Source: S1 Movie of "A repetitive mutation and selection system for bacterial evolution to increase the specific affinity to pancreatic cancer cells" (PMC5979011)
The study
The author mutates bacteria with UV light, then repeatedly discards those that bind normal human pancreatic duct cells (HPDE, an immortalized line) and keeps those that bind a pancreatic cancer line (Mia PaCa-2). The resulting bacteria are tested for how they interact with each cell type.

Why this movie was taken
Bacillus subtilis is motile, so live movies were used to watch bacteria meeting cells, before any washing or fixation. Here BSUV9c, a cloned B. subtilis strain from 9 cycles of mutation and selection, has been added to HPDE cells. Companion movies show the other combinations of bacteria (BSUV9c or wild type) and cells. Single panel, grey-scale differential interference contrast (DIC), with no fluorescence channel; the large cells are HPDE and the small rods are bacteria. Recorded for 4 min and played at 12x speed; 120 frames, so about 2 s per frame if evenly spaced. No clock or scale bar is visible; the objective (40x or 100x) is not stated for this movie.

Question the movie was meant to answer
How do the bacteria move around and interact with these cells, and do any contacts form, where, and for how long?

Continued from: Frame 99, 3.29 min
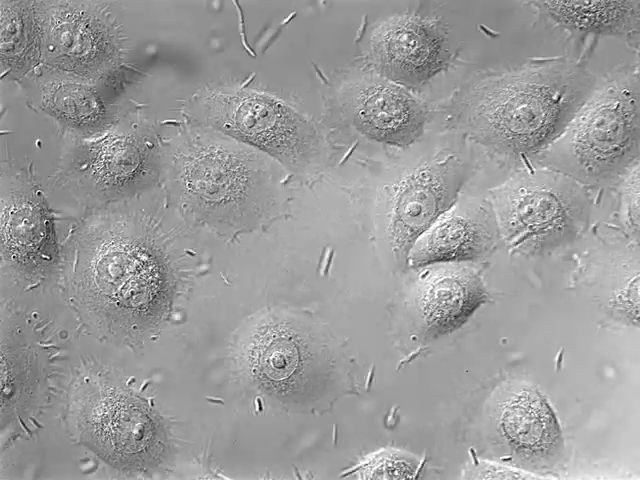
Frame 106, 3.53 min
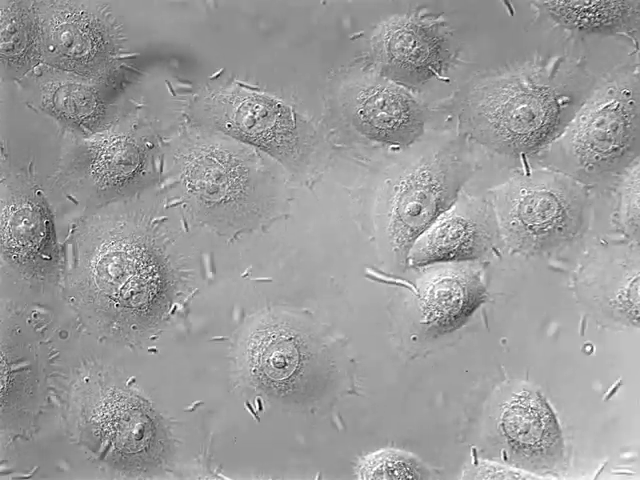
BSUV9c shows here that even a long chain can travel, though slowly. A chain several rods long, probably unseparated siblings, passes over the left central pair by 3.43 min, crosses the open gap and touches the right-hand stack by 3.50 to 3.53 min. It advances roughly its own length or less every 2 s, slowly enough to follow, whereas most single rods are in new places each time. HPDE surfaces did not stop it, and its latest contact is too recent to call bound.

Two long holds end. The cleft rod shifts and changes pose at 3.46 min as another rod crosses its site, stands upright at 3.50 min as the chain arrives, and is gone by 3.53 min, so a neighbour may have knocked it loose. The rod held at the lower left cell's margin from the start is joined by another rod by 3.29 min, and both are gone by 3.39 min.

Three new candidates appear. A short rod at the binucleate cell's margin keeps its site and angle from 3.43 min while others pass. A bent pair at the upper central pair's upper cell keeps one end in place from 3.46 min as it turns, and a short rod lies along the lower cell's edge from 3.50 min.

The rods between the right-hand cells, by the central lower cell, at the left-edge cell and at the bottom right margin persist. HPDE cells show no visible response.

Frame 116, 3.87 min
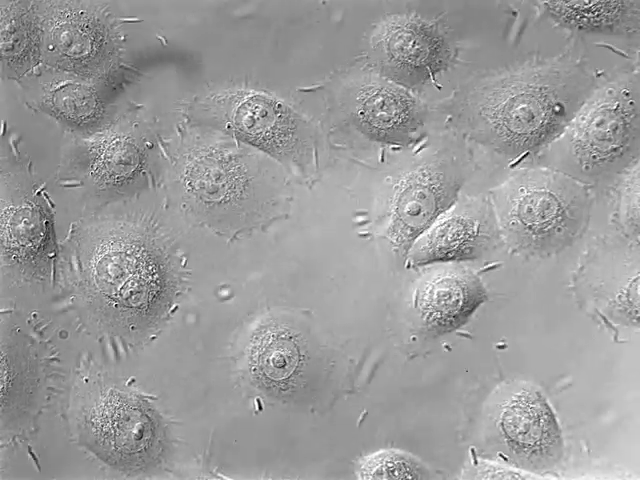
BSUV9c's chain fails to hold HPDE: it curls against the lowest cell of the right-hand stack at 3.56 min and has left that margin by 3.60 min. A long, curved body lying over the same cell at 3.63 min, and then gone, is probably the chain moving on across it.

The cleft site itself stays empty. From 3.60 min a short body sits instead at the tapered corner of the middle cell, about one rod length away, and remains to 3.87 min. It may be the dislodged rod caught again or a different bacterium; either way, this is a new hold rather than an unbroken one.

The newer candidates now look like holds. The rod at the binucleate cell's margin has kept its site for about 26 s, the bent pair at the upper central pair's upper cell for about 24 s, its outer half turning while the inner half keeps its place, and the short rod at that pair's lower cell for about 22 s, although unseen replacement remains possible.

The rod between the right-hand cells stays steep until 3.80 min, then lies oblique by 3.87 min, again swivelling without release. The rod by the central lower cell keeps its pose as its companion leaves by 3.63 min, and the rods at the left-edge cell and bottom right margin persist. Most other contacts end within seconds, and HPDE cells show no visible response.

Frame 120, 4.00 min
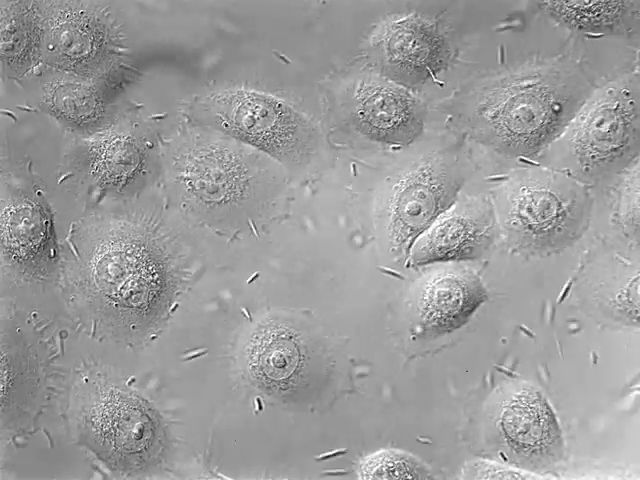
BSUV9c ends the movie as it began, with swimmers touching HPDE often and few staying, but more holds now coexist. The rod at the lowest stack cell's upper corner and the bent chain at the right-hand cell's scalloped margin are both gone within about 2 s. A rod over the lower right cell at 3.97 min has left by 4.00 min. Rods now gathered at that cell's upper edge are new arrivals, so their fate is unknown.

The rod between the right-hand cells swings widely without release: flat at 3.93 min, it stands end-on as a round profile at 3.97 min and lies at the opposite tilt by 4.00 min. This is strong support for a hold near one pole. The rods by the central lower cell, at the left-edge and binucleate cells' margins and at the middle stack cell's corner keep their places, as do the bent pair and the short rod at the upper central pair. One rod at the bottom right margin stays while its neighbour leaves.

Across 4 min, contacts do form. Clearly held rods number about four at the start, about three midway and about eight now, so holds build up slightly, without dense coating or a visible HPDE response. This movie alone cannot show whether selection reduced binding; that needs the companion movies.

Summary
BSUV9c is a motile population sampling a sparse layer of spread HPDE cells. Probably driven by flagella, rods cross gaps, margins and cell bodies on varied headings, and most contacts end by the next frame, about 2 s later. A several-rod chain crosses the field slowly, roughly its own length every 2 s or less (about 3.3 to 3.6 min).

A few bacteria stay. A rod between two right-hand cells remains from 0.00 to 4.00 min, swinging from steep to flat to the opposite tilt and standing end-on at 3.97 min. A rod beside the central lower cell also lasts throughout, turning gradually through nearly a quarter turn and staying upright from about 2.4 min. A rod landing on the upper right cell by 0.03 min rocks there to the end.

Other holds come and go: lower left margin (0.00 to 3.36 min), bottom right margin (0.47 to 1.75 min, with new rods from 2.46 and 3.23 min), left central pair's edge (0.67 to 1.65 min) and right-hand cleft (2.69 to 3.43 min). The left-edge cell's hold (from 2.05 min) and those at the binucleate cell and upper central pair (from about 3.4 to 3.5 min) last to the end. Clearly held rods rise from about four, or three midway, to about eight. HPDE cells show no clear retraction, blebbing or engulfment.

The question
Bacteria swim freely and touch HPDE often. Most contacts last seconds, some 20 to 80 s, and a few nearly the full 4 min. Lasting ones lie mainly at margins or between cells, but a small pair also pivoted on bare substrate for about 16 s. DIC cannot show whether the anchor is membrane, projection or substrate, and 2 s sampling can hide replacement.

In the companion movies, dozens of BSUV9c rods sit on Mia PaCa-2 margins from the start, a second BSUV9c and HPDE movie shows only one or a few held rods, and wild type on HPDE shows no clear lasting rod in the periods compared. The contrast is thus between cell types; these single fields do not show that selection lowered HPDE binding below wild type.

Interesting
1. The right-hand rod pivots without leaving, which could mean adhesion near one pole or through a flagellum. I am confident of the pivoting, but not of the anchor. Faster imaging with labelled flagella and membrane, plus a non-flagellated mutant, would test this.

2. Lasting holds favour cell edges and narrow gaps, and the same spot at the bottom right margin was used twice. Exposed matrix, projections or slower flow there could retain rods. Confidence is moderate, because rods over granular cytoplasm are harder to track. Mapping dwell times against distance from the margin, with matrix-coated cell-free areas as controls, would test it.

3. The compact body over the upper right cell is probably a bacterium: it arrives as a rod, then alternates between round and side-on profiles near one place for almost 4 min. That free rocking makes a vesicle or an internalized rod less likely, though replacement is not excluded. Labelled bacteria, a membrane dye and confocal z-stacks would settle it.

